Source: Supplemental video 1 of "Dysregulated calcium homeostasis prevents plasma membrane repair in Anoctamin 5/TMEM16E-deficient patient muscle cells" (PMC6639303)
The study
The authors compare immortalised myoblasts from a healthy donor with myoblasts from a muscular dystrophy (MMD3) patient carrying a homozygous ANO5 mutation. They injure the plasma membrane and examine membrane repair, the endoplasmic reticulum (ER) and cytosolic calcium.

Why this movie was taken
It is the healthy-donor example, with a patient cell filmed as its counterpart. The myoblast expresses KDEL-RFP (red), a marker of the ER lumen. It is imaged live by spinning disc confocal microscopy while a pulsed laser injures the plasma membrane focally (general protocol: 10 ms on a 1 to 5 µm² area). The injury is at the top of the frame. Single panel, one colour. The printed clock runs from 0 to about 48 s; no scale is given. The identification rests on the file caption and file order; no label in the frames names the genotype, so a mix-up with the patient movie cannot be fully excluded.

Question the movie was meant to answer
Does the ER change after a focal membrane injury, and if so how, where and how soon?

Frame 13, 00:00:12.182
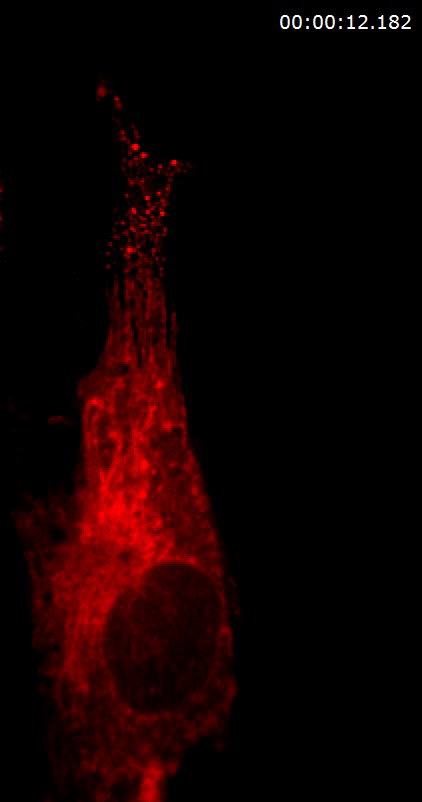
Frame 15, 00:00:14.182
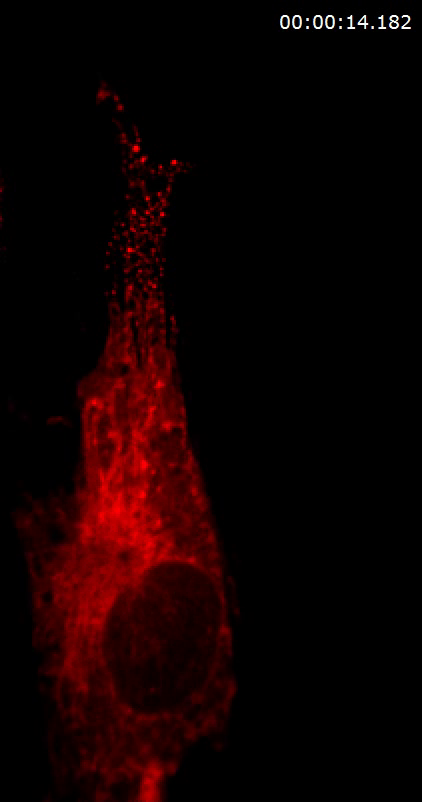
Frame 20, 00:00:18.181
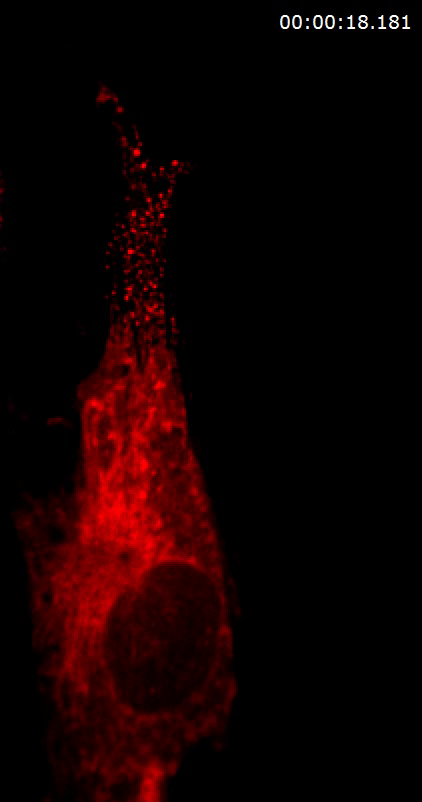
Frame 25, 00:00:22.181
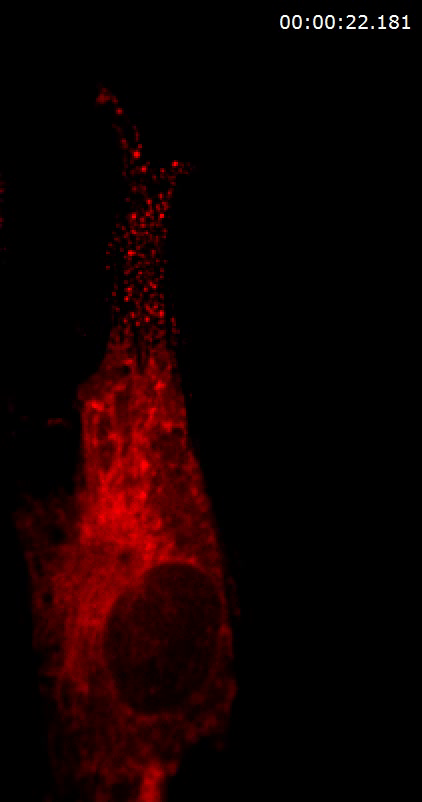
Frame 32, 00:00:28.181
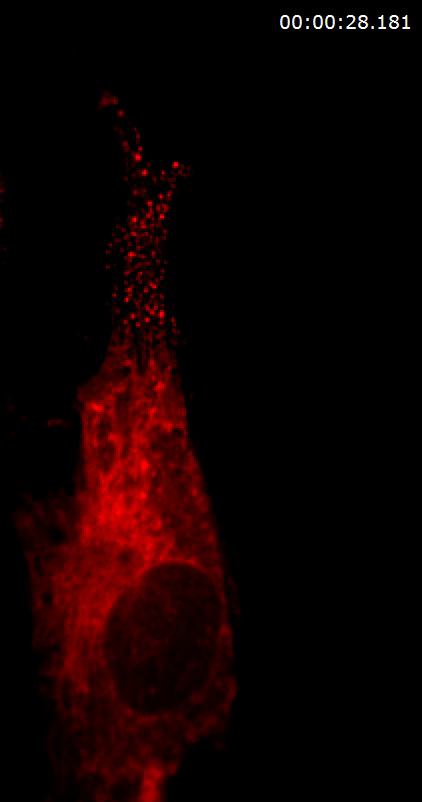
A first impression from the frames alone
ER break-up decelerates and nearly halts at the neck of the process. Seen: most of the process ER turns into dots by frame 13. The limit then creeps to the neck by about frames 20-25 and advances little to frame 56, while the cell body keeps a network. Inference: the narrow process may confine a signal such as calcium, which is then diluted by the larger cytosol, buffered, or pumped away by SERCA. Alternatively, the denser ER may resist breakage. A front set by cell shape would confound comparison of genotypes unless wound site and geometry are matched.

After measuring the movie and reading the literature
ER break-up stops just before the cell body
In the one healthy muscle precursor cell filmed, the ER of a wounded thin arm breaks into beads within seconds, but the beaded zone stops growing about 8 to 12 seconds after the wound, just before the arm widens into the cell body; what stops it is not known.

What could not be tested comes first: calcium was not imaged with the ER, wounds of matched shape do not exist in the files, and only one healthy time-lapse is available. The cause of the stop is therefore open.

The stop itself is seen, in 1 of 1 healthy cell. After a laser wound at the tip of the process the ER is still a network in the first frame after tip loss and is beaded over most of the process 2 s later. My first texture ratio suggested a slow creep into the neck, to y=349-380 px. A control then showed that dimming alone produces much of that late rise, so I withdrew it. A dimming-resistant measure, corrected for drift, puts the limit at 281, 322, 330 and 333 px at 12, 14, 16 and 18 s, and at 329-334 px in every later time point. The body keeps its texture; beading of a quarter of its ER would have been detected, a tenth might not.

Confinement by a narrow process is not demonstrated. The limit rests where the process is 78 px wide, before the main shoulder, and a constant-width model did as well as the real width on the earlier trace. The same place is where ER brightness begins to climb, so density and width are confounded. Calcium clearance alone also fits poorly: in the paper's averages healthy calcium is still near peak about 10 s after injury and reaches baseline only near 40 s, after the limit has halted. Early resealing or local calcium remains my leading account, at about 40%.

In the 1 patient cell the wide body beads without a comparable stop. Raw texture supports this out to about 440 px from the wounded edge, late and weakly beyond 200 px, but does not establish beading in the far process. One patient still, wounded at a narrow tip, also beads past the widening. With one movie per genotype and unmatched shapes, this is a contrast and not a genotype test.

The paper reports the limited extent in healthy cells but, in what I read, not the time course. Its scoring example, Supplemental Fig. 6A, appears to be this cell while the limit was still moving: about 25% of visible length then, about 33% after the halt. This is one illustration; its effect on the published data is unknown. The nearest outside paper opened, on neuronal ER fission, reports an occasional distal-to-proximal wave without a wound. What is left as new is an early halt in one cell.

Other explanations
1. ER density or type resists beading: about 25%. For: the halt at y=328-334 is where pre-injury ER brightness begins to climb (43 at y=320, 57 at 340, 73 at 350). Against: dense patient ER does bead (1 cell: raw SD 1.4-1.7x at 80-200 px from the edge). Resistance that depends on ANO5 is not excluded.
2. Narrow process confines the signal, wide body dilutes it: about 20%. For: the halt is close to the shoulder. Against: local width at the halt is 77-78 px against 58-65 px just above, whereas the main step (92-112 px) is 30-50 px further on. In the paper's healthy Fluo-4 example the body signal also rises (1 example); the dye does not give absolute calcium. In the Fig. 6e vehicle-treated patient example, beads pass where the process widens (1 still example). Width and density change together here and cannot be separated in one cell.
3. Beads beyond the limit hidden by thickness or dimming: about 10%. Against: planted-bead control and body texture. For: y=340-360 dims by more than half, and up to about a tenth of the body ER could bead unseen.
4. Laser heating or retraction: about 5%. The network was intact after tip loss and the limit moved for several seconds; retraction is only a few px.

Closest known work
PMC6639303 (source, opened): same cell, limited fragmentation near the wound in healthy cells and larger in patient cells. Left as new: the time course and early halt, in one cell.
PMC2668765 (opened at passages): nearest outside paper. Glutamate/NMDA or ionomycin fragments neuronal ER, usually the whole neuron nearly together, in some cases as a gradual distal-to-proximal wave. Same: ER fission advancing along a process. Differs: bath stimulus, minutes, no wound, no halt reported in the passages read.
PMC8090859 (opened, whole): injury calcium is taken into the ER by SERCA with ANO5; no ER fragmentation front.
PMC7044169 and PMC8209475 (search abstracts only): wound- or axotomy-induced mitochondrial fragmentation; another organelle.

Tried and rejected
Withdrawn after checks: the 1.5x ratio front near y=380, its exponential tau, slow neck conversion, end F/T of 40%, and the patient far-process rise of 1.6-1.9x. Patient mean brightness falls by 37-65% by region, and offset dimming alone gives ratio rises of 1.6-2.6x there. Raw SD, which dimming lowers, still rises 1.4-1.7x at 80-200 px and 1.2-1.3x at 200-440 px by the last frame, but only 1.05-1.11x beyond 440 px, so beading of the far process is not shown by this measure. The 240-440 px rise is late and nearly simultaneous, so a clean travelling front there is not shown.
Also rejected: square-root and power-law laws from the wound; geometry-weighted models as no better than constant width. No micrometre scale was assigned.

